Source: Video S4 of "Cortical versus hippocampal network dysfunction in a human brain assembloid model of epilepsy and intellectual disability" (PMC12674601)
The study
The authors fuse iPSC-derived cortical or hippocampal organoids with ganglionic eminence (GE) organoids, and compare network activity in assembloids from patients with gain-of-function SCN8A variants (developmental and epileptic encephalopathy 13) with controls.

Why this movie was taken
It is one of the two-photon calcium recordings of hippocampal-GE assembloids. Labels read "iCtrl P1 Hc+GE": the CRISPR-corrected isogenic control for patient 1. Cells carry GCaMP7f under the synapsin promoter, delivered by AAV at days 88-95 and imaged 14-16 days later; signal (shown yellow) brightens when calcium rises. Activity is spontaneous. Single panel, 512 x 512 pixels, field about 0.5 x 0.5 mm, acquired at 31 Hz. The authors' captions "Synchronized" (first frame) and "Unsynchronized" (last frame) suggest different recordings or fields joined together. The printed clock reads 0.000 at the start and 193.224 at the end, presumably seconds; it may not run continuously, and playback speed is not stated.

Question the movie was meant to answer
How is spontaneous calcium activity distributed across cells and time in a control hippocampal assembloid?

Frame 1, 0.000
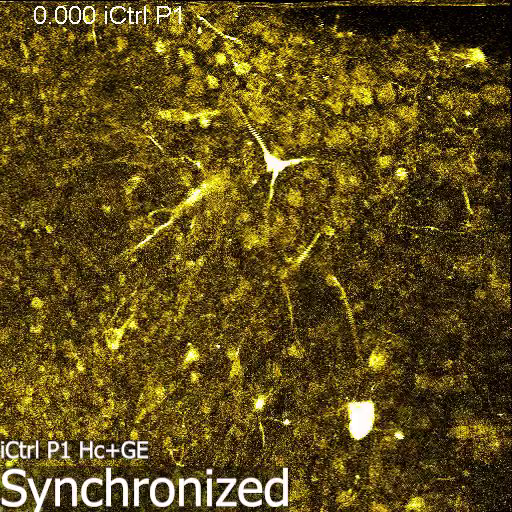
The assembloid is a young human circuit: its hippocampal part supplies mainly glutamatergic neurons, and its GE part supplies GABAergic interneurons that can migrate in and connect with them. When a neuron fires, depolarisation opens voltage-gated calcium channels and GCaMP7f brightens within tens of milliseconds, then fades more slowly, so a burst of spikes reads as one transient. SCN8A encodes Nav1.6, a sodium channel concentrated at the axon initial segment, where it helps set spike threshold. Here the patient's variant has been corrected, so the recording asks how excitation and inhibition distribute firing when that channel is normal: shared bursts, independent firing, or both.

At this moment, near the tissue edge, most labelled cell bodies are dim and closely packed, which suggests that much of the population is near resting calcium. One multipolar neuron stands out, its soma and three tapering dendrites strongly lit, and a thick process is bright nearby. A large, rounded, saturated cell deeper in the tissue may be overloaded with indicator or unhealthy. A single frame cannot separate high calcium from high GCaMP expression, and shape alone does not identify interneurons. "Synchronized" is the authors' label; showing it requires many cells to brighten together in later frames.

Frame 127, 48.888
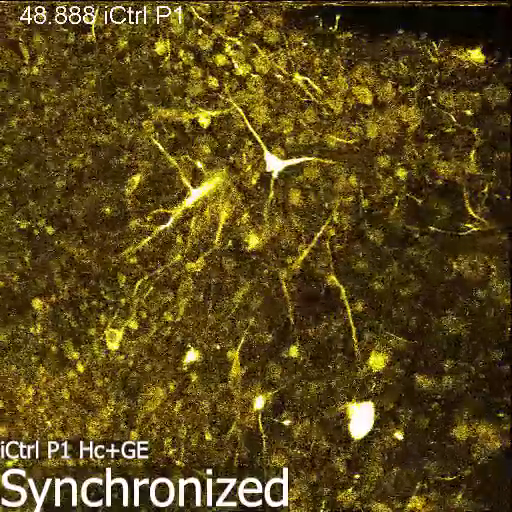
The circuit fires no shared burst in these 49 s: the packed somata near the tissue edge never brighten together, and several become fainter while neighbouring neurites grow clearer. The second neuron's soma and a soma below the multipolar neuron brighten steadily over the whole interval while one of the multipolar neuron's dendrites fades. Such slow, opposite ramps fit a small axial drift of the focal plane better than changing activity.

One event does look like firing. A diffuse soma beside the second neuron, with a thin process, stays steady until about 45 s, then brightens by roughly half within about 2 s while its neighbours hardly change. Local input or its own excitability could drive it, so at least one cell can be active without recruiting the network.

The multipolar neuron stays saturated throughout. A GCaMP7f transient after a brief burst should decay within a second or so, so its brightness probably reflects heavy indicator expression or persistently high calcium, and saturation could hide its spikes. The thick process now resolves as part of the second neuron, with a bright soma and branching dendrites.

Synchrony is not yet shown. Network bursts are often brief, with quiet gaps while synapses recover and inhibition restrains firing, and this interval could be such a gap.

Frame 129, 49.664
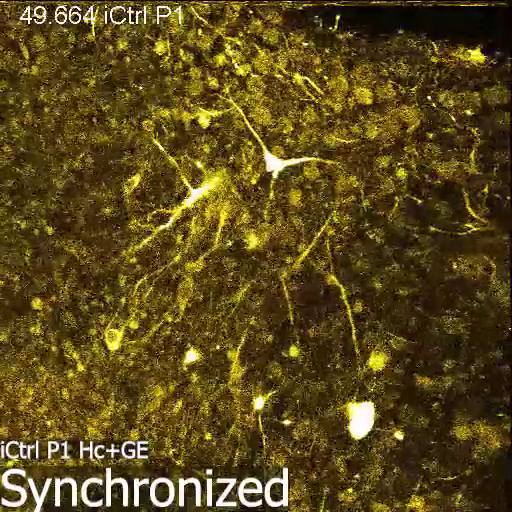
The circuit is still near rest, but a first faint rise appears: by 49.7 s the spindle-shaped and elongated neurons deeper in the tissue are roughly 15% brighter than before, more than they have fluctuated so far, and the population signal as a whole rises by about 2%. The packed somata near the tissue edge and most neuropil do not change measurably, and the two large neurons hold their brightness.

A focal shift is a poor explanation, because the rise comes in one step after a long steady stretch and the landmark cells keep their outlines. It is more likely a small calcium rise in a few neurons that share input. Because each view averages a fraction of a second, it could be sparse firing throughout or stronger firing just at the end.

The diffuse soma beside the second neuron keeps the raised signal it gained about 2-3 s ago, so its activity is prolonged or its calcium is slow to clear. Whether it helps excite the others cannot be told from timing alone.

One soma deeper in the tissue shows a bright rim around a darker centre. GCaMP is normally kept out of the nucleus, so this suggests a healthy cell.

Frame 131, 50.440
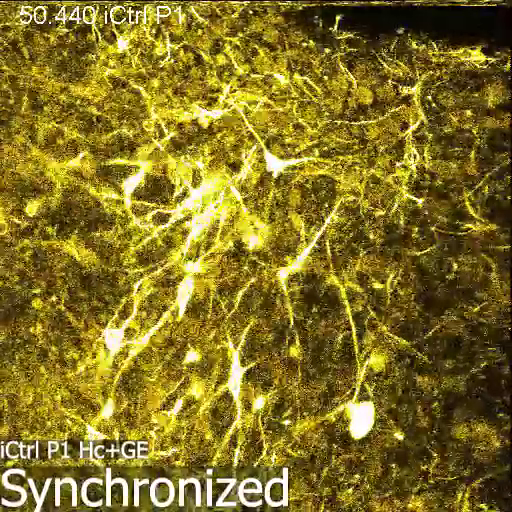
The circuit now fires a shared burst: within 0.8 s many neurons and the surrounding neuropil brighten together, while the tissue edge and the two landmark neurons keep their positions, so a focal shift cannot explain it. The faint soma beside the second neuron saturates along with its processes, and so do several elongated neurons deeper in the tissue. This supports the "Synchronized" label for this event.

Recurrent glutamatergic excitation probably recruited these cells faster than inhibition could contain it. Calcium entry during backpropagating spikes and synaptic input would light the dendrites. The views are too far apart to show where the burst began or what GE interneurons contributed.

Recruitment looks uneven: many rounded somata near the edge stay dim, perhaps because they are less mature or weakly connected, so they were a poor gauge of network state. The large rounded cell now shows attached-looking processes, making it more likely a neuron, though its saturated soma cannot report firing.

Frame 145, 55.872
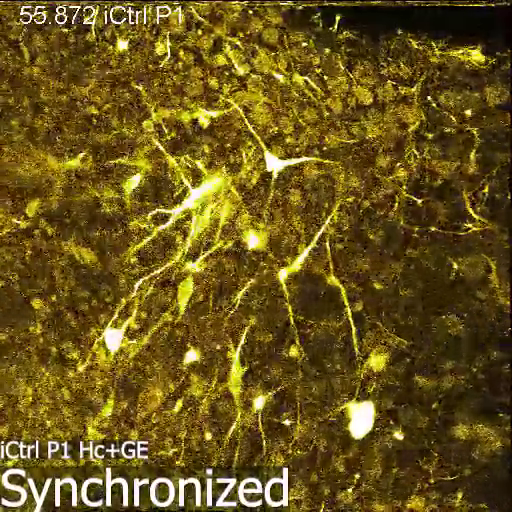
The shared burst subsides together, as its rise did. Calcium peaks at about 51.2 s, with the cluster around the second neuron at its brightest, then falls across the field from about 52 s, fastest around 53 s, and passes half its height near 53.9 s. Neuropil and many fine processes fade early, while several somata and thick dendrites stay lit longer. Thin neurites probably clear calcium faster because they have more membrane pump per volume, though saturation also delays visible dimming in bright cells.

This decay takes several seconds, so my earlier estimate of about a second, based on a brief burst, was too short for this event. Either firing continued past the peak, or a large calcium load was slow to clear. Synaptic depression, calcium-activated potassium currents and GABAergic inhibition could all end the burst, but calcium imaging alone cannot separate them.

By 55.9 s the elongated neurons are dimmer but not dark, so recovery looks incomplete. The multipolar neuron and large rounded cell stay saturated, consistent with high baseline signal.

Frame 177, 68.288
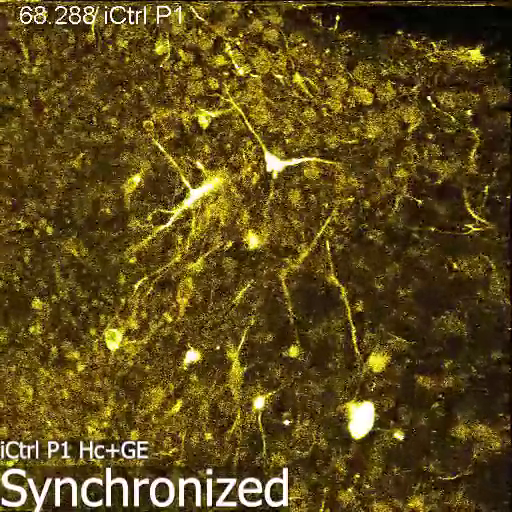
The circuit finishes recovering from the shared burst and settles into quiet, with no second burst up to 67.5 s. Calcium falls most clearly until about 60-62 s, then nearly levels off. The spindle-shaped soma below the second neuron fades almost into the neuropil, and the saturated soma farther along its neurites dims to a rim around a dark nucleus, showing a cell returning toward rest rather than one damaged by overload. At 68.3 s the quiet may be ending: the spindle-shaped and elongated neurons brighten slightly again, by about a tenth or more.

The tail therefore lasts roughly ten seconds after onset, too long for GCaMP7f unbinding alone. Slow calcium extrusion, release of mitochondrial calcium or waning residual firing could each sustain it. During the quiet, synapses probably recover from depression while afterhyperpolarisation and inhibition hold excitability down, though none of these is measured here.

The multipolar neuron's soma stays saturated, but its dendrite pointing away from the tissue edge dims with the population. It probably joined the burst, so its constant soma brightness was hiding activity.

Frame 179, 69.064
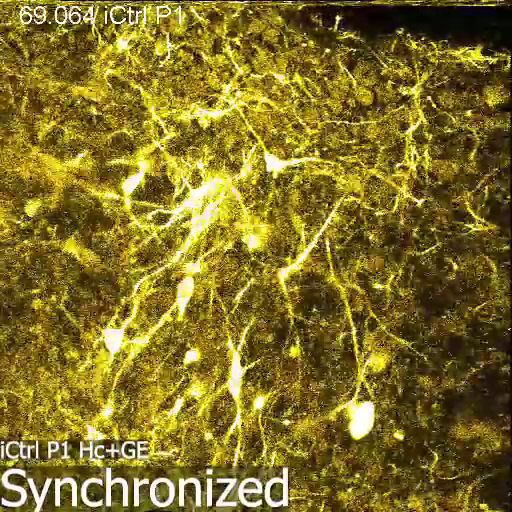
The circuit fires a second shared burst, about 18-19 s after the first began. Within 0.8 s, the spindle-shaped soma below the second neuron, the soma that had faded to a rim and the elongated neuron deeper in the tissue all saturate again, while neurites and neuropil brighten across the field. Recruitment of the same cells suggests a recurrently connected ensemble, probably reignited once its synapses and excitability had recovered. One interval cannot establish a rhythm, and the trigger is not visible.

The large rounded cell's processes light up with the ensemble, so it is probably an active neuron whose saturated soma hides its calcium changes. Fine branches of the multipolar neuron brighten too, strengthening the case that it participates.

Participation remains selective: many rounded somata near the edge and several small ones deeper in the tissue barely change. They may be weakly connected, inhibited or less mature, so "Synchronized" describes a responsive subset rather than every labelled cell.

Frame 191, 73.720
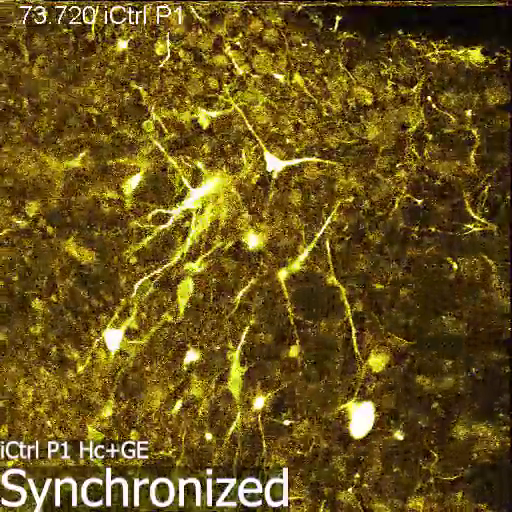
The second shared burst peaks and winds down much like the first, but slightly sooner. Calcium climbs further to about 69.8 s, then falls across the field, fastest around 71 s. Neuropil and fine branches fade first, including the neurite tuft near the far end of the tissue edge and the distal branches of the multipolar neuron. The spindle-shaped and elongated somata stay near saturation until about 71-72 s, then dim together. The soma farther along the second neuron's neurites remains saturated, so recovery is incomplete.

The population signal stays above half its peak for about 3.1 s, against about 3.7 s in the first burst. After only 19 s of rest, synapses or excitability may not have fully recovered, though two events cannot establish this.

The same participants, early neuropil loss and a decay lasting seconds still suggest a stereotyped network event. Shared input, from recurrent excitation or a common source, probably sets the onset, while each cell's calcium load and clearance shape its tail. Synaptic depression, potassium currents and GABAergic inhibition remain candidate brakes. That a corrected-control circuit bursts repeatedly suggests synchrony alone need not mean epileptic activity; comparison with patient tissue would have to show what differs.

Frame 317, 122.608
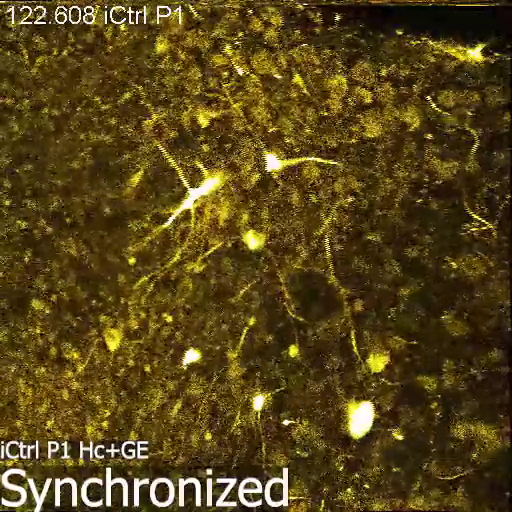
The circuit completes its recovery from the second burst and then stays quiet as a network, so shared firing here is episodic rather than regularly paced. By about 82 s the spindle-shaped soma has faded almost into the neuropil, the elongated neuron deeper in the tissue has dimmed, and the saturated soma along the second neuron's neurites has returned to a rim around a dark nucleus. None of them refires up to 122.6 s, so about 53 s have passed since the second burst began, nearly three times the earlier interval of about 19 s.

The quiet is not complete. The diffuse soma beside the second neuron brightens by about a quarter near 103 s and fades over a few seconds while its neighbours stay unchanged, so this cell probably fires on its own and fails to ignite the network.

Synapses probably recover well within this time, so the next burst may await a chance build-up of excitation, perhaps opposed by GABAergic inhibition. The multipolar neuron's edge-directed dendrite also fades slowly while the cell at the tissue edge sharpens; focal drift and scan-line misalignment explain this better than falling calcium.

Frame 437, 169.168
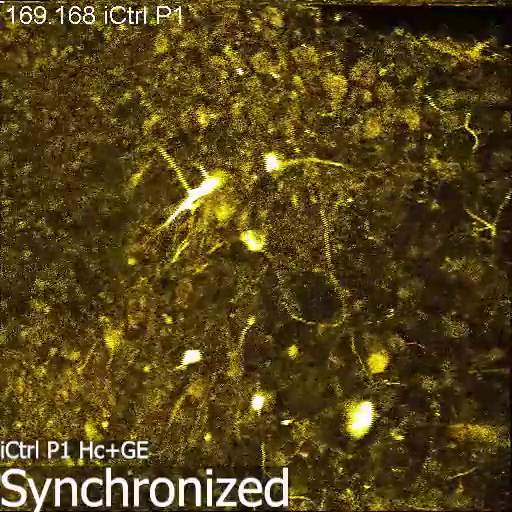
The circuit fires no shared burst in this whole interval, so it has now gone about 100 s since the second one began, roughly five times the first interval. The spindle-shaped and elongated neurons stay faint, and the soma along the second neuron's neurites never refills. The two bursts thus look like a close pair followed by long silence, which is hard to explain by synaptic recovery alone. In cultured cortical networks with GABA-A receptors blocked, bursts also come in series separated by long silences, attributed to an adaptation slower than synaptic depression [PMC3795681]. A slower excitability change, sustained inhibition or a rare trigger could each set the gap here.

One cell is active alone. The diffuse soma beside the second neuron brightens by about half near 126 s and again near 160 s, rising within about 2 s and fading over several seconds, while its neighbours hold steady. This rapid rise and decay fits independent firing, and shows that activity in one cell is not enough to ignite the network.

Slower changes have another cause: the edge cell blurs, the multipolar neuron's fine branches fade, and a neurite curving around a dark, unlabelled space becomes clearer, as expected from focal drift.

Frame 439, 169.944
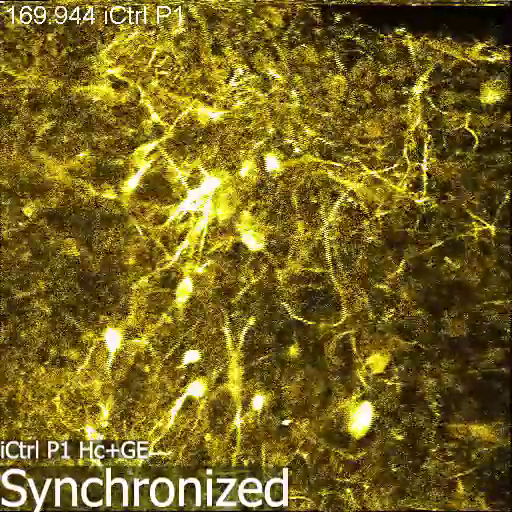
The circuit fires a third shared burst, about 101 s after the second began, so the long silence was a pause and not a loss of the ability to synchronise. Within 0.8 s, spindle-shaped and elongated neurons deeper in the tissue go from almost invisible to bright, several near saturation, and neuropil and neurites light up across the field. The tissue edge and the neurite around the dark space hold their positions, which argues against focal drift.

An elongated neuron beside the second neuron brightens along its soma and branching processes, while several rounded somata near the edge change little. Recruitment is again broad but selective. The multipolar neuron's edge-directed dendrite, which had faded from view, begins to reappear, so this cell probably still takes part although its soma is too bright to show it.

Intervals of about 19 and 101 s argue against a fixed pacemaker. A likelier account is an excitable recurrent network that recovers, then waits for enough chance or local input to ignite. The trigger and any role of GE interneurons remain unseen.

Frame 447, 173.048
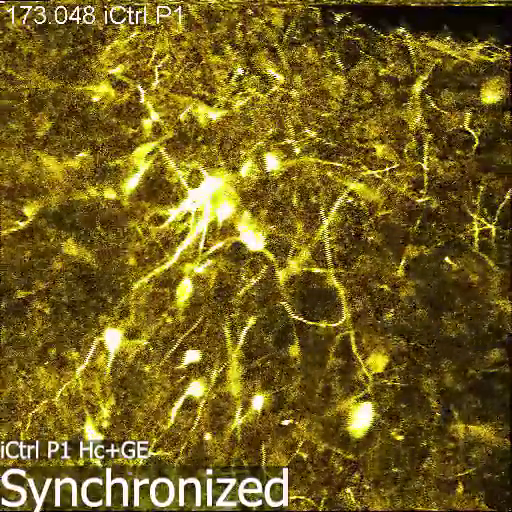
The third burst runs much the same course as the first two: calcium keeps climbing after the onset, peaks at about 170.7-171.5 s, then begins to fall. The earlier view caught the rise, since the diffuse soma beside the second neuron, only moderately lit then, is saturated by 170.7 s, and the branching neurites below it and around the dark space fill in. These cells may have been recruited slightly later, or their calcium may simply have taken longer to build up over repeated spikes.

Neuropil loses signal first, clearly by 172.3 s and further by 173.0 s, and the elongated neuron beside the second neuron dims. Several deeper somata and the thicker neurites stay near saturation, as in earlier bursts.

About 3 s after the bright onset view, a little over half of the population's rise remains, as in the first burst, whereas the second burst had already lost more than half by then. The second burst followed only 19 s of rest, so a short rest may have trimmed it, while brakes engaged during firing and calcium clearance set most of the duration. Saturation prevents comparison of burst size.

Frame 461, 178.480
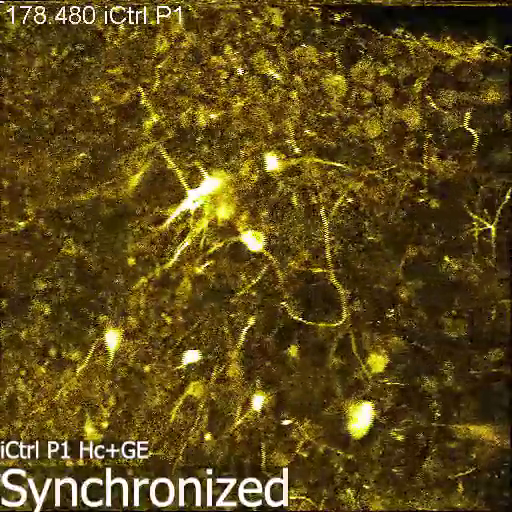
The third burst now ends across the ensemble, with a fast fall in calcium followed by a slow tail. The signal drops fastest in the first two seconds or so, to about 175.4 s, when the elongated neuron beside the second neuron, the diffuse neuropil and many fine branches dim together, then declines only gradually. The early drop probably marks the end of shared firing, and the tail reflects slow calcium clearance or sparse residual spikes.

Recovery differs between cells. The spindle-shaped soma below the second neuron fades almost into the neuropil and one deeper soma loses its saturation, while several others stay saturated, from larger calcium loads or more indicator.

The population stays above half its peak for about 3.7 s, the same as in the first burst and longer than the second burst's 3.1 s. The two bursts that followed long quiet thus match, and the one after 19 s is the shorter. This fits partial recovery of synapses or excitability after a short rest, though three events are few. Packed somata near the edge stand out more as the neuropil darkens, probably from improved contrast or slight focal drift, not recruitment.

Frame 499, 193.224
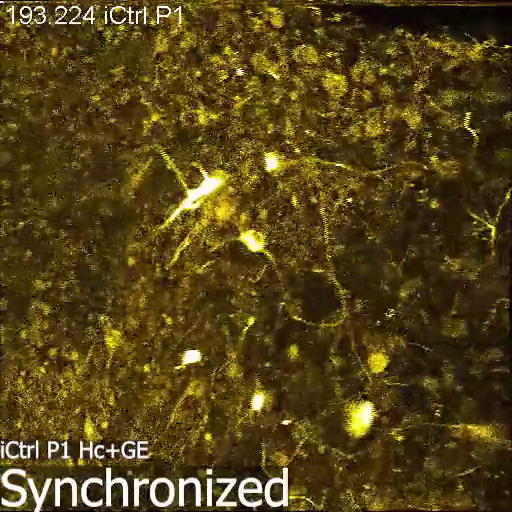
The circuit completes its recovery from the third burst and returns to quiet, with no further shared burst in the roughly 23 s since onset. That already exceeds the first interval of about 19 s, so a burst does not reliably bring on a second one. The teardrop-shaped soma along the second neuron's neurites falls from saturation to a faint soma by about 186 s, while the diffuse soma beside the second neuron and the fine neurites fade and nearly level off earlier in the interval. This smooth loss without renewed brightening fits slow calcium extrusion better than repeated firing, though sparse spikes could prolong it.

The population as a whole is down to about a tenth of its rise some ten seconds after onset, as before, but the teardrop-shaped soma takes about 16 s. It was also among the slowest to recover from the earlier bursts, so the long tail is probably a property of this cell, such as a large calcium load or slow clearance. Several compact somata remain saturated after the ensemble has quietened, which points to heavy indicator expression or high resting calcium more than to a lingering burst load.

Shared firing is thus brief, selective and irregularly spaced in this control field.

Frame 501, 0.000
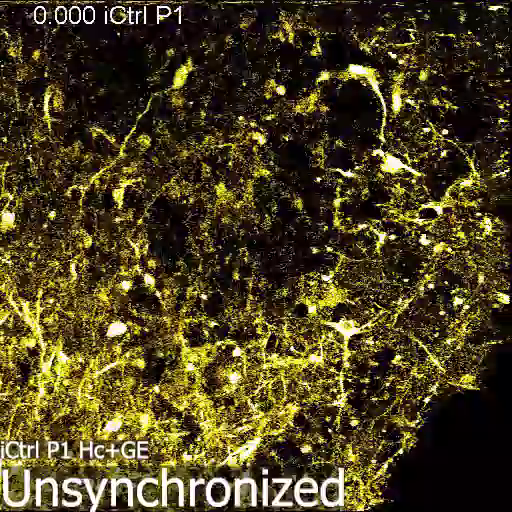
The clock restarts and the tissue edge, neurons and neurites all differ, so this is a separate recording of another control field. The change from the last view says nothing about how the first circuit behaved, and my summary of brief, irregular bursts applies only to that field.

Here a multipolar neuron near the tissue edge extends several processes through dense neuropil, and other neurons send long neurites, one curving around an unlabelled space. Many somata and neurites are bright while neighbouring regions stay dark, but this could reflect uneven GCaMP expression, depth or display contrast as easily as calcium.

"Unsynchronized" is the authors' label, and one view cannot test it: individual cells would have to brighten and fade at different times. If they do, fields of the same corrected genotype can occupy different network states, perhaps because local recurrent excitation, GABAergic inhibition or maturity differs, or because a quiet gap between bursts was sampled.

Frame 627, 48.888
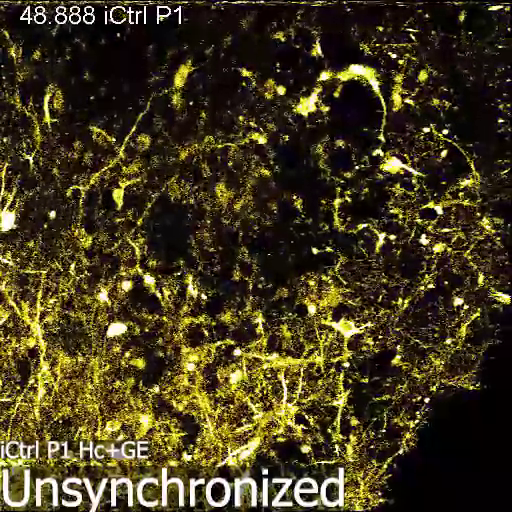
The circuit in this field shows activity scattered among individual cells, and no shared burst occurs in these 49 s. A diffuse soma in the middle of the field fires at about 18 and 29 s. The multipolar neuron's long dendrite brightens near 25 s, dims by about 31 s and brightens again near 43 s. A process below a small soma deeper in the tissue is bright at about 25-33 s, then fades by 40 s. The cell body at the end of the neurite curving around the unlabelled space rises by 16 s, weakens near 33 s and is bright again by 40 s. Two thin, neighbouring neurites light up at about 45-49 s.

These staggered changes support "Unsynchronized". Each neuron probably fires on its own local input, without enough recurrent excitation to recruit the rest, or with GABAergic inhibition containing the spread. A burst with the first field's long tail would have stood out, but that field also had long silences, so 49 s is too short to exclude one here.

The general loss of neuropil signal and some somata is slow and one-way, unlike these transients, and more likely reflects focal drift or bleaching.

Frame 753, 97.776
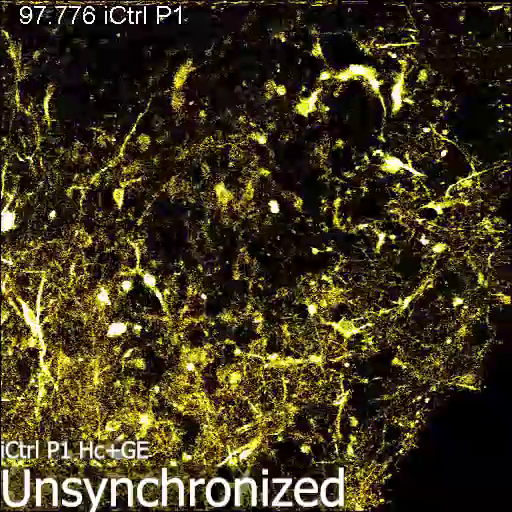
The circuit keeps firing cell by cell, and no shared burst occurs between 49 and 98 s. The two thin neurites lit earlier are dim by 57 s, when a small branched process near the curved neuron brightens for only a few seconds. A compact cell in the middle of the field rises from about 59 s and stays saturated. Its diffuse neighbour fires twice, jumping within 0.8 s near 78 s and again near 85 s, holding until about 89 s and fading by 97.8 s. A soma beside the curved neurite rises in steps near 78 and 87 s. The curved neuron holds its position, and such abrupt steps are poorly explained by focal drift.

The neighbour's repeated rises fit separate episodes of firing driven by local input. The compact cell's unbroken signal could instead be a calcium overload; in neonatal brain slices, overloaded, GCaMP-filled neurons drop out of network activity [PMC11232372].

A dim soma touching an elongated neuron far from the tissue edge loses its signal between about 81 and 88 s and does not recover by 97.8 s, while the elongated neuron keeps its outline. It may have ruptured and lost its indicator, though a very local movement is possible.

The bursting field was also silent for about 101 s, so this field may still be able to burst. Weak recurrent excitation or effective GABAergic inhibition could keep its activity local, but neither is measured.

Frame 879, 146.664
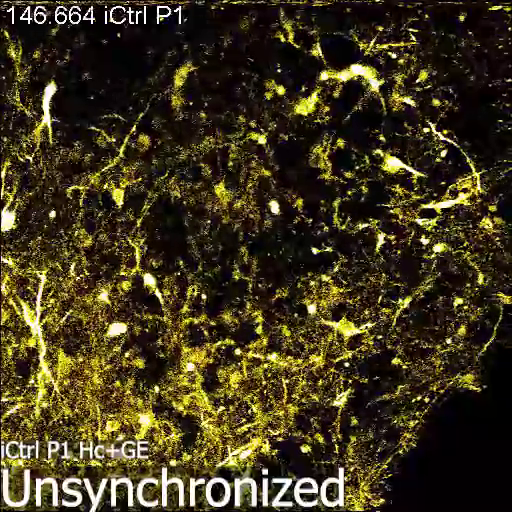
The circuit in this field still fires cell by cell, now about 147 s without a shared burst. That exceeds the first field's longest gap of about 101 s and strengthens the authors' label, although a rarer burst is not excluded.

The compact cell's diffuse neighbour fires near 108, 118 and 130 s and fades by 147 s, and a diffuse soma below the curved neuron fires near 104 and 128 s. A soma beside the forked processes fires near 120 and 134 s. An elongated neuron far from the tissue edge brightens from about 135 s and saturates by about 141 s. Two cells peaking together are not a population event; they may share local input. Repeated activity in one cell without spread suggests weak coupling or effective inhibition.

The soma beside the curved neurite brightens again in two steps, near 106 and 116 s, then falls by about 130 s, so firing explains it better than drift; as it dims, a differently shaped process shows in its place. Drift could still explain the neurite newly visible along the tissue edge. The compact cell's roughly 80 s of saturation favours heavy expression or sustained calcium over firing. The elongated neuron keeps its outline as it fills, so its calcium probably rose, but with no decay yet it may be overloaded rather than spiking.

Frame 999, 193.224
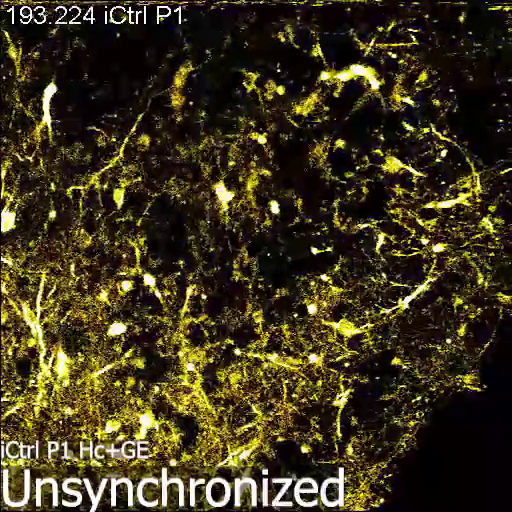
The circuit ends this recording still firing cell by cell, with no shared burst in about 193 s. Two small somata beside the same bright teardrop-shaped cell take turns: one peaks near 160 s and again by 185 s, the other near 174-178 s. The compact cell's diffuse neighbour fires near 161, 168 and 182 s and again at 193 s. A long neurite in the middle of the field flashes at about 154 and 164 s, and the process reaching toward the multipolar neuron lights near 161, 182 and 192 s. The multipolar neuron's long dendrite brightens several times between about 154 and 169 s and again at the end.

Adjacent cells active at different times without a lasting focus change argue for independent firing, probably from local synaptic input or intrinsic excitability, with recurrent excitation too weak or inhibition too strong to recruit the rest. Over the whole recording, no more than about a fifth of the most variable sites began to brighten together, roughly what chance predicts.

The soma beside the forked processes, which had fired and recovered before, fires near 149 s and then stays bright from about 154 s, dimming only slightly at the end. The elongated neuron also never dims, yet both keep their outlines, so sustained calcium is likelier than drift. They may be overloaded.

Corrected tissue thus shows both shared bursts and scattered firing, though two fields cannot show how common each is.

